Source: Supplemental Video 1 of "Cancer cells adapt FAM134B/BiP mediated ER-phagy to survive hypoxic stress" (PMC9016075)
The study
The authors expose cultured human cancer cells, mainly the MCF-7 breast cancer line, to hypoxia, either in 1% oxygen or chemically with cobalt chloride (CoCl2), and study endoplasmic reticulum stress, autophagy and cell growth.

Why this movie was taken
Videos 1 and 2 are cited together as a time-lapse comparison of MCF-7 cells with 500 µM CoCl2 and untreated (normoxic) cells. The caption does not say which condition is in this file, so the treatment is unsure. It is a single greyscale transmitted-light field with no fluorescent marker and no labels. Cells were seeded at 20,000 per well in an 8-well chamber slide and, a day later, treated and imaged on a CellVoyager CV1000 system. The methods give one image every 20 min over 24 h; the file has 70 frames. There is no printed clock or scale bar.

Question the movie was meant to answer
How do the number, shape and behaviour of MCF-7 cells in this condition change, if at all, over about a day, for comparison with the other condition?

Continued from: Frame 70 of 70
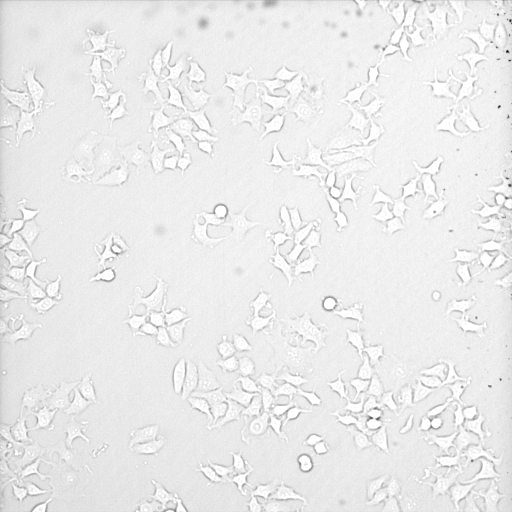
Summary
MCF-7 cells grow here through a repeated cycle. Spread cells release their adhesions, round up under cortical tension, divide, and their daughters grip the substrate again. At the start (0 h, frame 1), roughly a hundred cells stand alone or in small groups. Mitosis is visible in the first hour and continues throughout, with well over a hundred divisions in all. By 9 h (frame 28) many singles have become pairs or islands.

Entry fluctuates, with busy periods around 11–13, 16–18 and 20–23 h, but each dip is followed by recovery. Many cells go from rounding to separation in about 40–60 minutes, suggesting prompt spindle-checkpoint release; a few stay round longer but still divide. Daughters usually flatten within 20–40 minutes, often beside each other, so islands enlarge and link mainly through division. From about 20 h, cells born during the recording divide again. By 23 h (frame 70) there are about two hundred cells or more.

Loss is rare. A small isolated sphere that never spread lyses at about 6–7 h (frames 18–21) and leaves a pale remnant. One daughter of a slow mitosis left of centre shrinks to a dark-rimmed bead (frames 62–70) and is probably dying.

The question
In this condition, cell number at least roughly doubles, cells stay spread and motile at their edges, and division continues to the end without sustained arrest or a wave of death. Frames 1, 28, 47 and 70 show the increase; frames 53–55, 61–63 and 66–70 show sustained late mitosis. Angular and flat shapes coexist from the start, with no lasting population-wide change apart from denser, more connected islands.

This does not identify the treatment. The companion recording (Video 2) also keeps dividing, so if one of the two holds 500 µM CoCl2, that dose did not stop division or cause mass death within a day. In other work, 100–300 µM cobalt restrained MCF-7 growth over days, with marked death only at 1 mM or more (PMC6091074). The wells differ in pace: between frames 10 and 70 the cell-covered area grows about 1.7-fold here and 1.5-fold there, with about a third more rounded cells per covered area here. One cell in Video 2 stays round for about seven hours and flattens without splitting. This leans weakly toward this file being the untreated well, but Video 2 starts denser and each is a single field. HIF-1α, ER stress and autophagy cannot be seen.

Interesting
1. Sisters keep step through a whole cycle. The straight-bordered mid-field pair is born at frame 20 and divides at frames 62 and 63, about 14 h later; a pair right of centre is born at frame 15 and divides about 16 h later, about 40 minutes apart. An upper-left pair born at frame 23 probably does the same at frame 67. They may inherit similar levels of cell-cycle regulators. Only fast cycles fit twice into this recording, so these times are not the population average. A FUCCI reporter with lineage tracking, compared against unrelated neighbours, would test this.

2. A large flat cell left of centre carries two nuclei from the start, rounds to nearly twice the usual mitotic volume and splits into three (frames 34–36). This is probably a tripolar division from doubled centrosomes, as described for tetraploid cells (PMC11287020). My confidence in the three-way split is fairly high, and in the mechanism moderate, because centrosomes are not labelled. Labelled centrosomes and chromosomes would settle it.

3. Two upper-left mothers divided roughly along the strand that tethered them (frames 66–68). Retraction fibres normally guide spindle positioning in other cells (PMC7614879), but with two cases my confidence is low. Imaging labelled membrane and microtubules, then cutting fibres by laser or using micropatterned adhesion, would test the link.

